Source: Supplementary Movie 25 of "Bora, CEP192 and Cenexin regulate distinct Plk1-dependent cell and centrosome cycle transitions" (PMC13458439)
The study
The authors deplete proteins that help activate the kinase Plk1 (Bora, Cep192 and Cenexin), singly or together, in human hTERT-RPE1 cells and follow the cell and centrosome cycles.

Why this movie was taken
It belongs to a live-imaging series timing cell-cycle phases. Its own description was not available; from the order of the series it is most likely the G2 recording of cells treated with siRNAs against Bora, Cep192 and Cenexin together, but this is not certain. Cells carry endogenously tagged mRuby-PCNA (apparently red). The authors' staging guide: nuclear PCNA is low and diffuse in G1, punctate in S, more uniform and brighter in G2, and diffuse or largely excluded from condensed chromosomes in mitosis. The methods for this type of imaging also list SiR-tubulin (microtubules) and SPY505-DNA (DNA); which of the other colours shows which is not stated. Single panel, one image every 10 min; printed clock (h:min) from 00:00 to 21:10. Scale bar 5 µm.

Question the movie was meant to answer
How do cells with this treatment progress through G2, and do they enter mitosis during the recording, and if so when?

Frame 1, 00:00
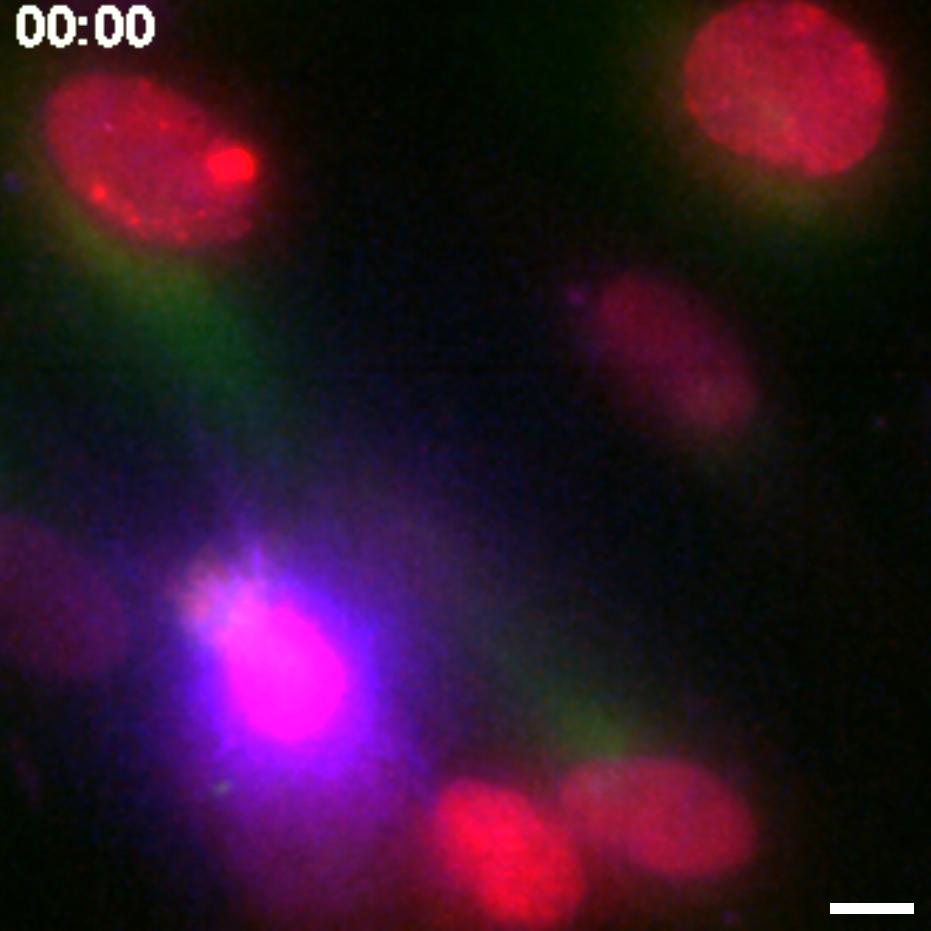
These are human RPE1 cells at different points in the cycle, and PCNA, the sliding clamp that tethers DNA polymerases at replication forks, reports where each one stands. Normally, once replication ends, Aurora A activates Plk1 with Bora's help. Cep192 brings both kinases to centrosomes, and Cenexin provides a Plk1 docking site on the mother centriole. Active Plk1 then helps switch on cyclin B–Cdk1 and matures the centrosomes for the spindle. If this is the triple depletion, the movie asks whether cells can still leave G2 on time, or at all.

The most informative cell now is the one whose nucleus carries a large PCNA focus and several small ones along its edge. It is probably in late S, copying its last heterochromatin, so the loss of these foci would mark its entry into G2. The large, nearly evenly bright nucleus across from it may already be in G2, though its fine graininess leaves S possible. The faint, smooth nuclei fit G1, while the small bright nucleus is harder to stage. One compact cell is intensely labelled and saturated; it could be rounded or dying, and no spindle or chromosome arrangement identifies it as mitotic. A broad PCNA haze with no nuclear outline spreads from one side of it; this could be glare, or a neighbouring mitotic cell whose PCNA has been released into the cytoplasm.

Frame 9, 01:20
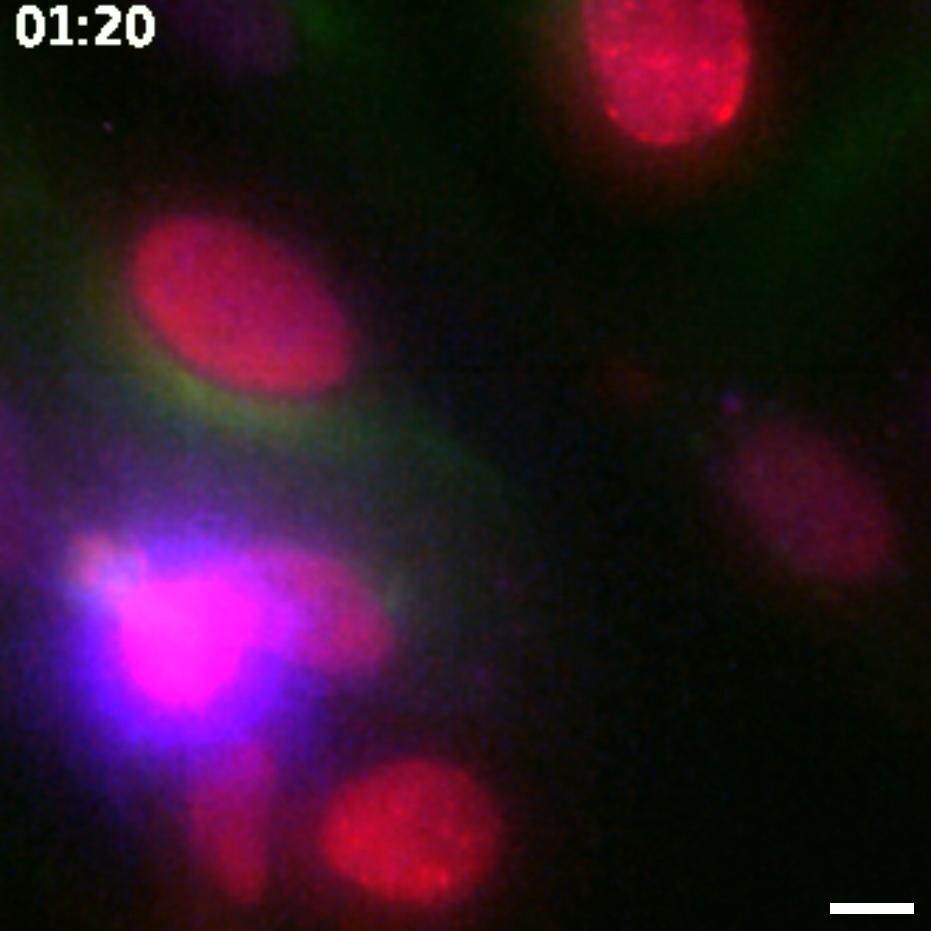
The cell with the large PCNA focus has finished replicating its DNA and entered G2. The focus shrinks to a remnant at the nuclear edge by 00:10 and is gone by 00:30; the nucleus then stays smooth and bright, as expected when the last forks finish and PCNA unloads from chromatin. Its G2 clock therefore starts between 00:10 and 00:30, and nearly an hour in the nucleus is still intact.

The large nucleus I thought might be in G2 is still replicating: PCNA foci now stud its interior and rim, a mid-to-late S pattern. The small bright nucleus has grown rounder and shows a few foci, so it is probably in S too.

A separate cell, partly hidden by the saturated one, completes mitosis. Its PCNA is diffuse, without a nuclear outline, until 00:20. Two compact microtubule-rich poles stand about 7 µm apart at 00:10 and about 9 µm apart at 00:20, when a dense chromosome mass shows beside one of them, so the cell is probably in anaphase. By 00:30 two small PCNA-positive daughter nuclei have formed with a short microtubule rod between them, probably the midbody, and they enlarge over the next 20 min as they re-import PCNA. At least this cell therefore entered and left mitosis, although it was already mitotic early on, so its G2 length is unknown.

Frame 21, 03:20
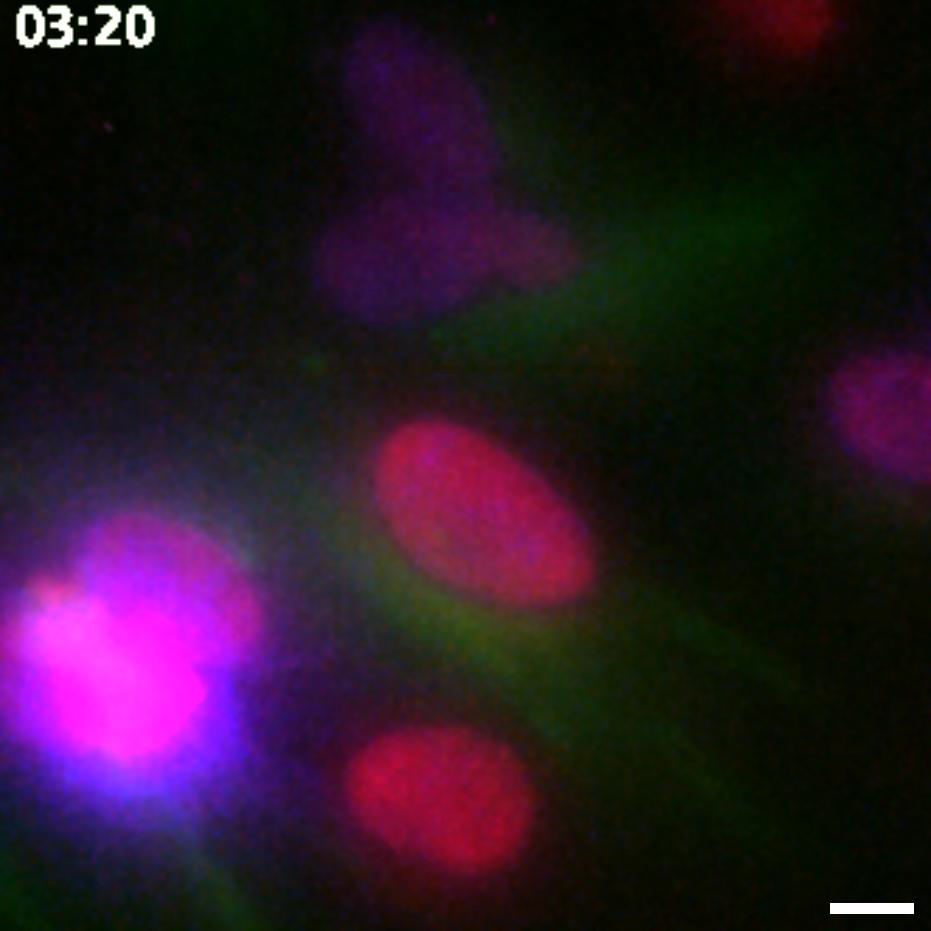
The tracked cell is still in G2 about three hours after its last replication foci vanished. Its nucleus stays intact, smooth and rich in PCNA, with no rounding or condensed chromosomes. Other work puts unperturbed RPE1 G2 at roughly three to four hours, so this is not yet a clear delay. The cell is also still migrating: a fibrous process, probably microtubule-rich, lengthens until about 02:20, and the nucleus then travels in that direction. Its microtubules therefore look like an interphase array, not a spindle.

The small bright nucleus keeps a few PCNA foci until about 02:20, but by 02:40 they have faded and it stays smooth at 03:20. It has probably entered G2 as well, giving a second clock, though focus could hide late foci. The brightening at 03:00 is field-wide, so it is not a rise in PCNA.

The mid-to-late S cell has left the field, so its G2 cannot be timed. The newly arrived nuclei have low, diffuse PCNA and are probably in G1 or quiescent.

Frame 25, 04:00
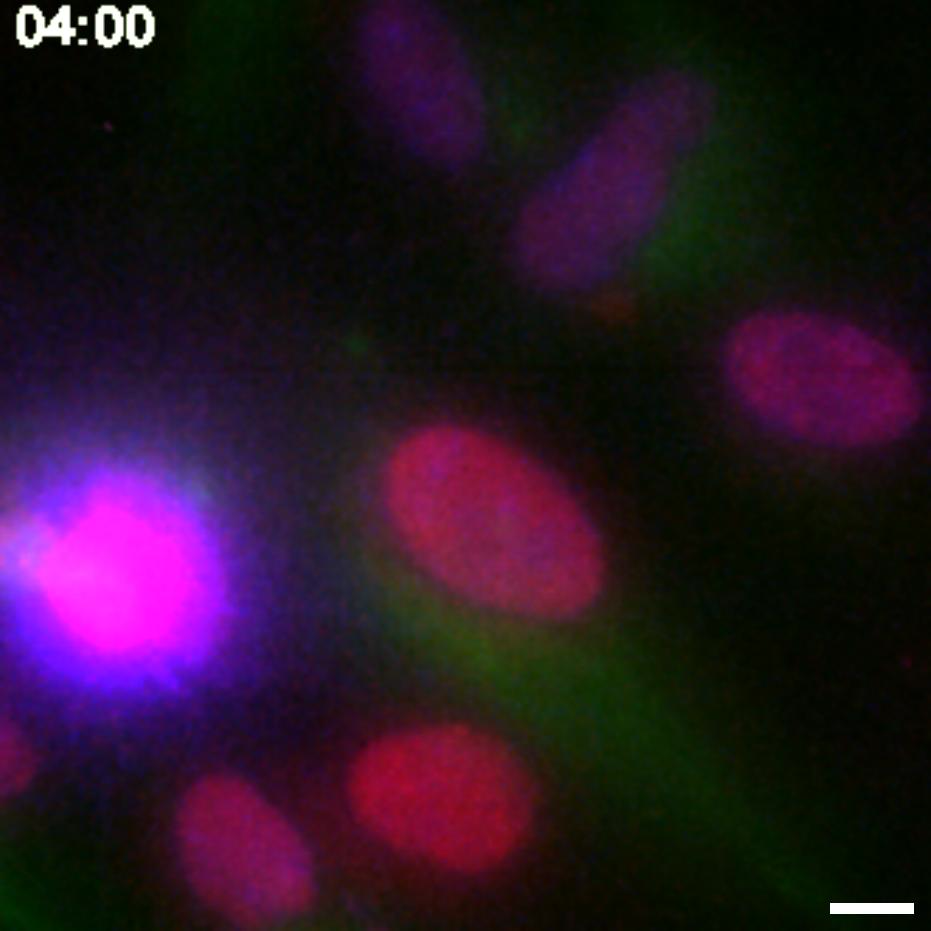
The tracked cell remains in G2 about three and a half hours after its last replication foci disappeared. Its nucleus is smooth, PCNA-rich and intact, and the probable microtubule signal alongside it still runs into a long process, an interphase arrangement with no sign of rounding. This is within or near the upper end of a typical RPE1 G2, so weak Plk1 activation is possible but not yet shown. The second bright nucleus also stays free of clear foci, which supports its G2 assignment since about 02:40.

The saturated cell lies over at least two neighbours. One nucleus of intermediate PCNA, with a curved microtubule bundle along its edge, stays under it; at 03:40, while that nucleus still shows on one side, a second one begins to emerge on the opposite side and is clear of it by 03:50. The second is therefore a different cell, which has probably migrated beneath behind its own microtubule-rich process. The saturated body shifts but stays compact and shows no chromosome arrangement. After four hours, a dying or dead cell lying over its neighbours fits better than normal mitosis, though prolonged arrest is not excluded. It is not the cell that divided in the first half hour.

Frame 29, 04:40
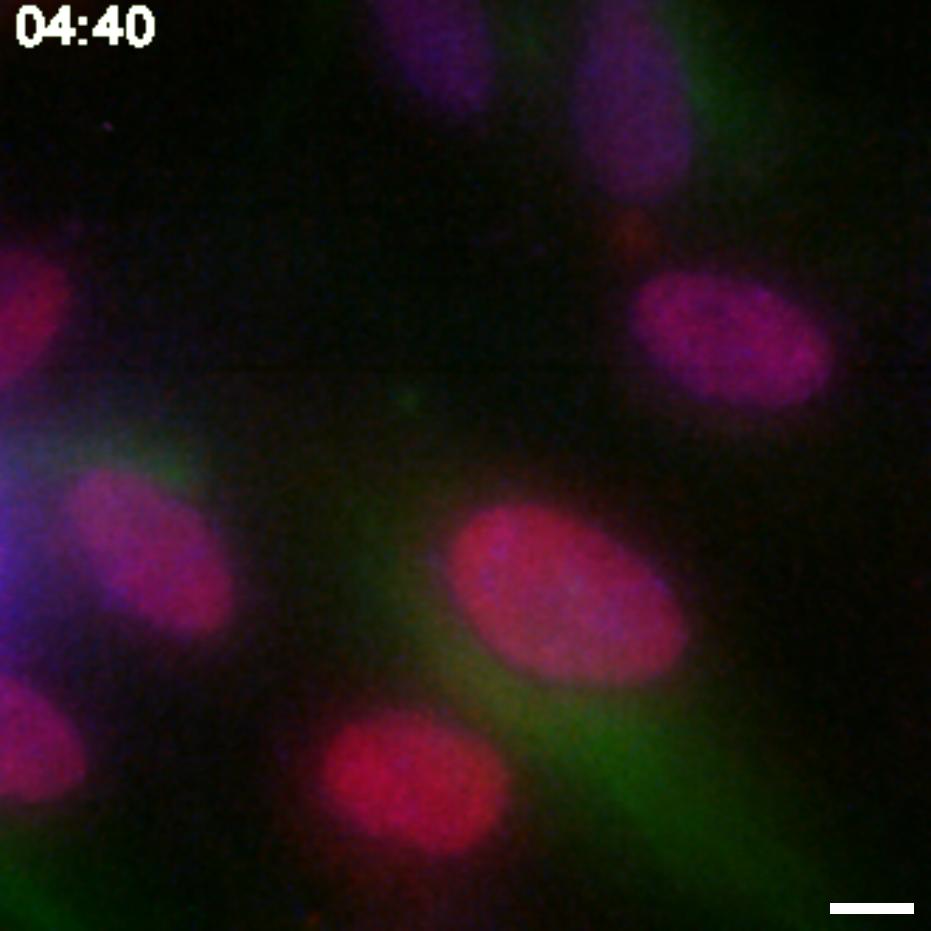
The tracked cell is still in G2, now 4 h 10 min to 4 h 30 min after its last replication foci vanished. Its nucleus remains smooth, PCNA-rich and intact as it advances along the probable microtubule-rich process, so the cell is still migrating with an interphase cytoskeleton rather than rounding for mitosis. That is slightly beyond the typical RPE1 G2 cited earlier. It would fit slow Cdk1 activation under weak Plk1 activity, but one cell this close to the normal range cannot show a delay. The second bright nucleus, about two hours into its probable G2, also stays intact, with only faint graininess.

The saturated body moves out of the field between 04:20 and 04:40, still compact and undivided as far as it can be followed. It uncovers an intact interphase nucleus with diffuse, intermediate PCNA and the same curved microtubule bundle at its edge, so this neighbour has lain beneath it and is a separate, living cell. This supports a dying or dead cell lying over its neighbours.

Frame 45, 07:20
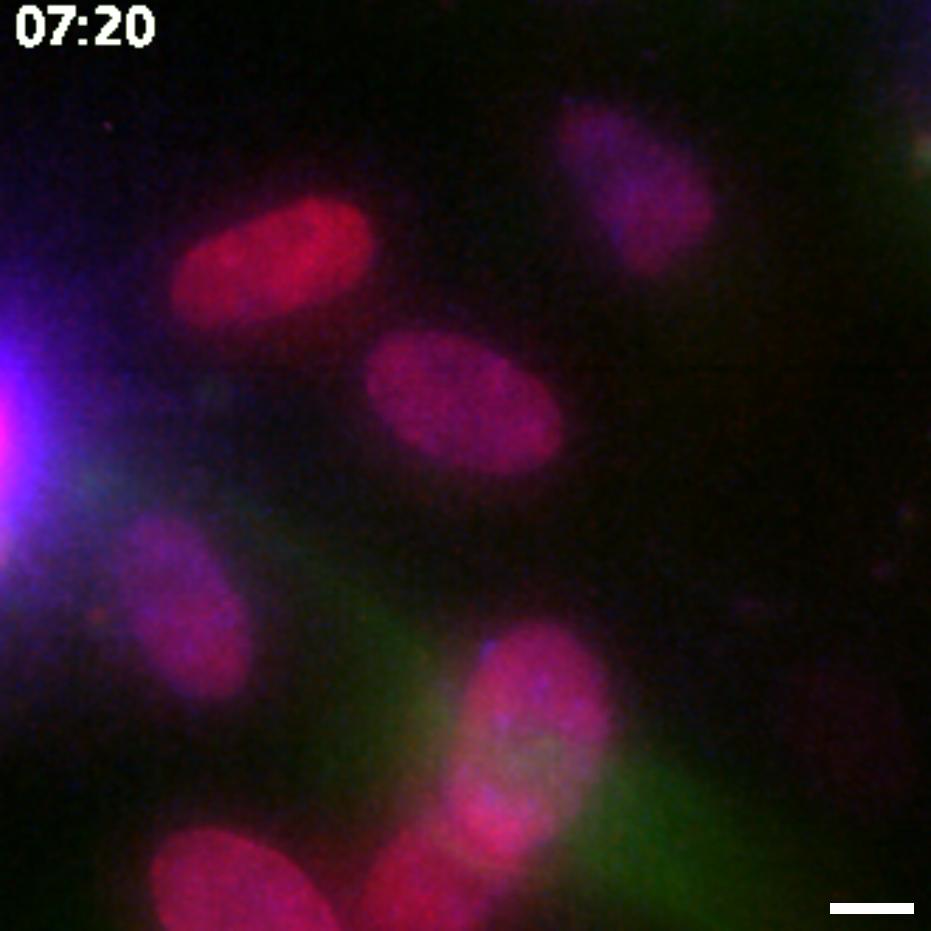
The tracked cell has now stayed in G2 for about seven hours after its last replication foci disappeared (6 h 50 min to 7 h 10 min), well past the three to four hours typical of RPE1. Its PCNA-rich nucleus is still intact, with no rounding, chromosome condensation or spindle. This is the strongest sign of delay so far and would fit too little active Plk1 to switch on cyclin B–Cdk1, although persistent DNA damage could look the same.

The cell is not inert: its nucleus turns by roughly a right angle between about 05:10 and 06:30, carrying a small rim spot, possibly dense DNA, round with it. Microtubule motors and actin commonly rotate interphase nuclei, so the turn need not signal mitosis. The second bright nucleus, now overlapped and partly out of view, also shows no division after about 4 h 40 min of probable G2.

A saturated body reappears beside the other cells by 06:30, perhaps the earlier one returning; its state remains unclear.

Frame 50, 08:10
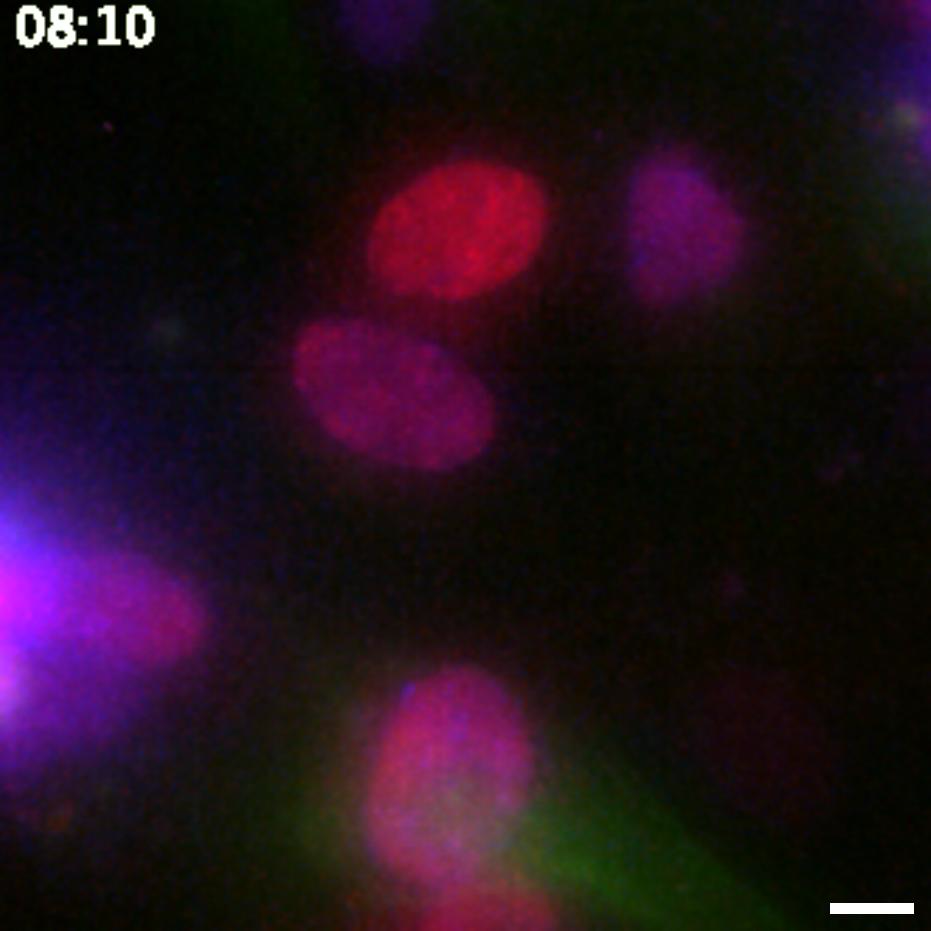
The tracked cell is still in G2, now 7 h 40 min to 8 h after its last replication foci disappeared, roughly twice the usual RPE1 G2. Its nucleus keeps a smooth outline and high PCNA, and the probable microtubule signal still runs into a broad interphase process, so there is no sign of mitotic entry. Several neighbours shift with it, so its small displacement does not show migration. The second bright nucleus is almost out of view, undivided as far as it can be followed.

A different PCNA-bright cell migrates past its neighbour, quickly until 07:40 and then slowly, as its nucleus changes from elongated to rounder, probably because cytoskeletal squeezing eases. Its PCNA turns finely grainy, which could mean early S, but without distinct foci G2 remains possible.

The saturated body shows a thin projection at 07:40–07:50, then slips mostly out of view. A retraction fibre or a dying cell's process could explain it, and no chromosome arrangement identifies mitosis.

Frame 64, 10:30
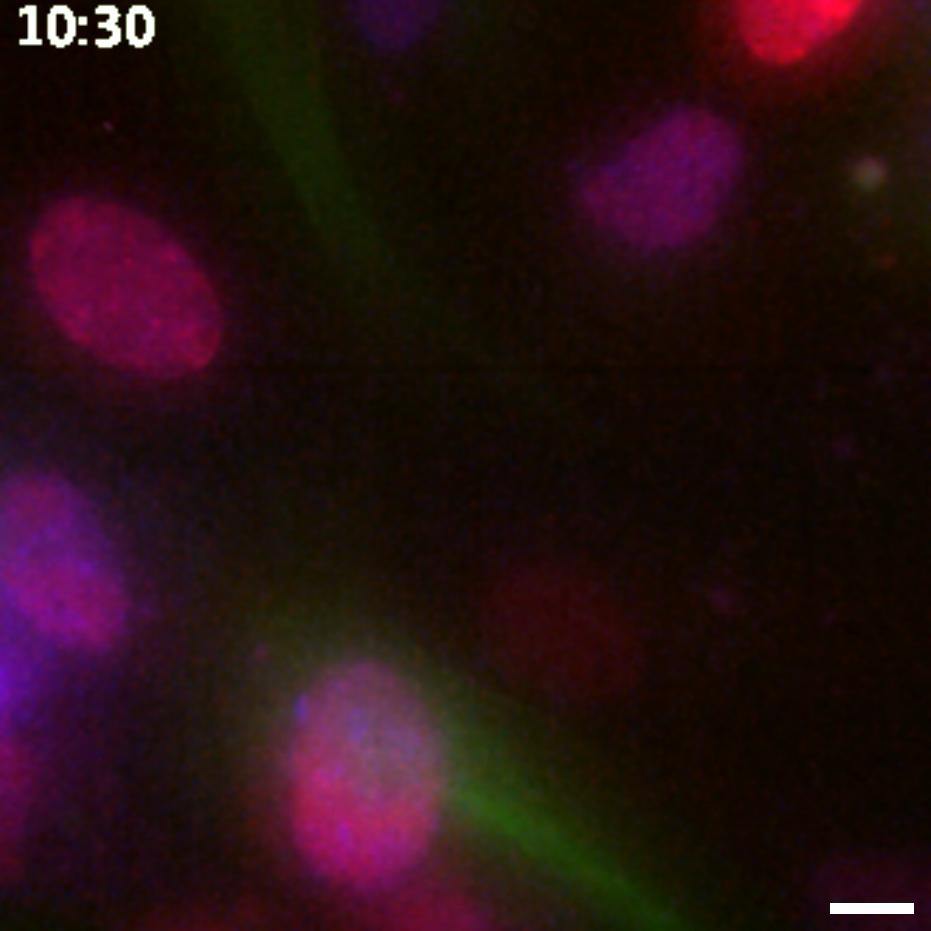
The tracked cell is still in G2 at 10 h to 10 h 20 min after its last replication foci disappeared, roughly three times the usual RPE1 length, and it shows no sign of entering mitosis. Its nucleus stays intact and rich in PCNA, and its rim spot keeps its place, so the nucleus has stopped turning. The probable microtubule signal, however, shifts from over one end of the nucleus to the other, while the process narrows to a thin bundle. One bright microtubule focus, probably the centrosome, stays over the nucleus; no second focus moves apart from it, as would be expected before spindle assembly. The interphase array is probably reorganising around a slowly drifting nucleus rather than building a spindle. This strengthens the case for a G2 block, such as too little Plk1 activity to trigger Cdk1, without excluding checkpoint arrest.

The PCNA-brightest cell migrates across its neighbour around 09:00 and mostly leaves view undivided. Its PCNA looks patchier at 08:30–09:00, so S remains possible. The large oval nucleus it left behind keeps a roughly steady ratio of PCNA to DNA signal, but a few of its PCNA specks sharpen after about 08:40. It may be approaching or entering S, suggesting that earlier cycle steps continue, though better focus could contribute.

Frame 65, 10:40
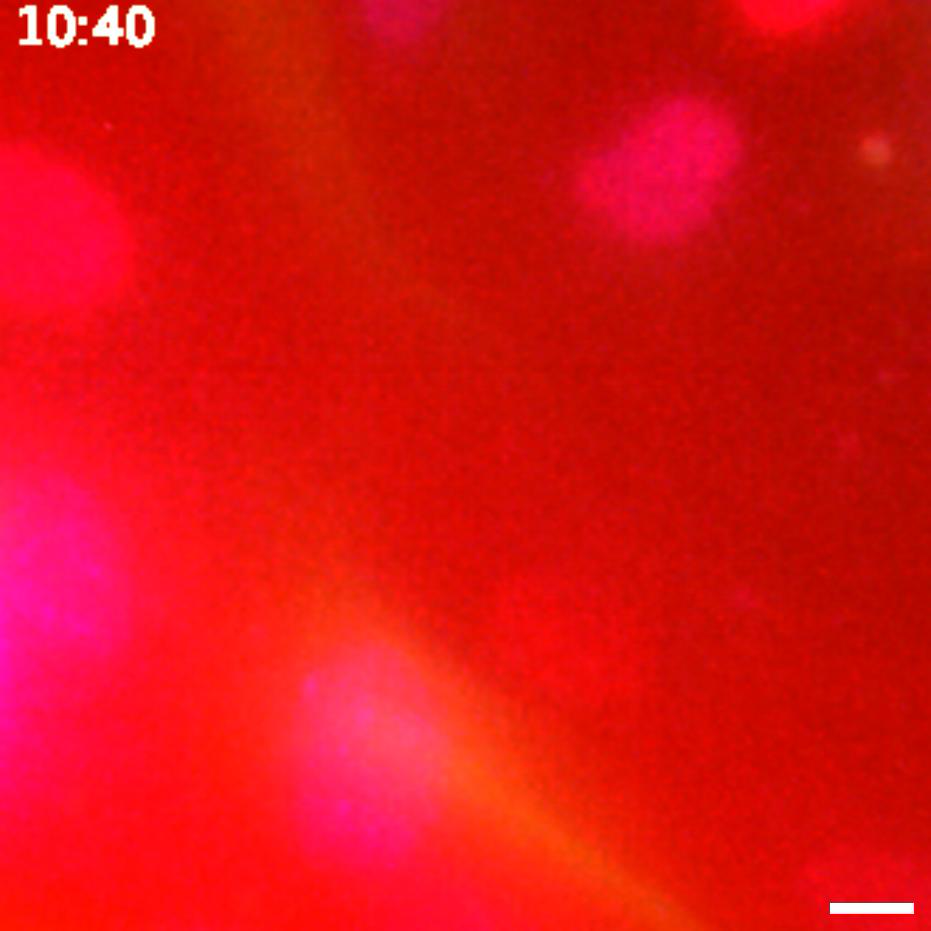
The tracked cell is still in interphase, now 10 h 10 min to 10 h 30 min after its last replication foci disappeared. Its nucleus keeps its oval form and rim spot, and the probable microtubule bundle still runs into the long process, so the cell has neither rounded nor built a visible spindle. The G2 block reading therefore stands.

PCNA has not surged. The PCNA-channel signal rises everywhere at once, including between cells, and most strongly toward one corner, so it is stray light or an exposure fault rather than PCNA leaking from a nucleus at envelope breakdown. It swamps fine PCNA texture, so foci cannot be judged here and no cell can be restaged.

The oval-nucleus cell above the tracked one probably migrates: its nucleus moves about 5–6 µm in ten minutes and is now partly out of view, while most other nuclei shift much less. It remains a single, intact nucleus as far as it can be followed.

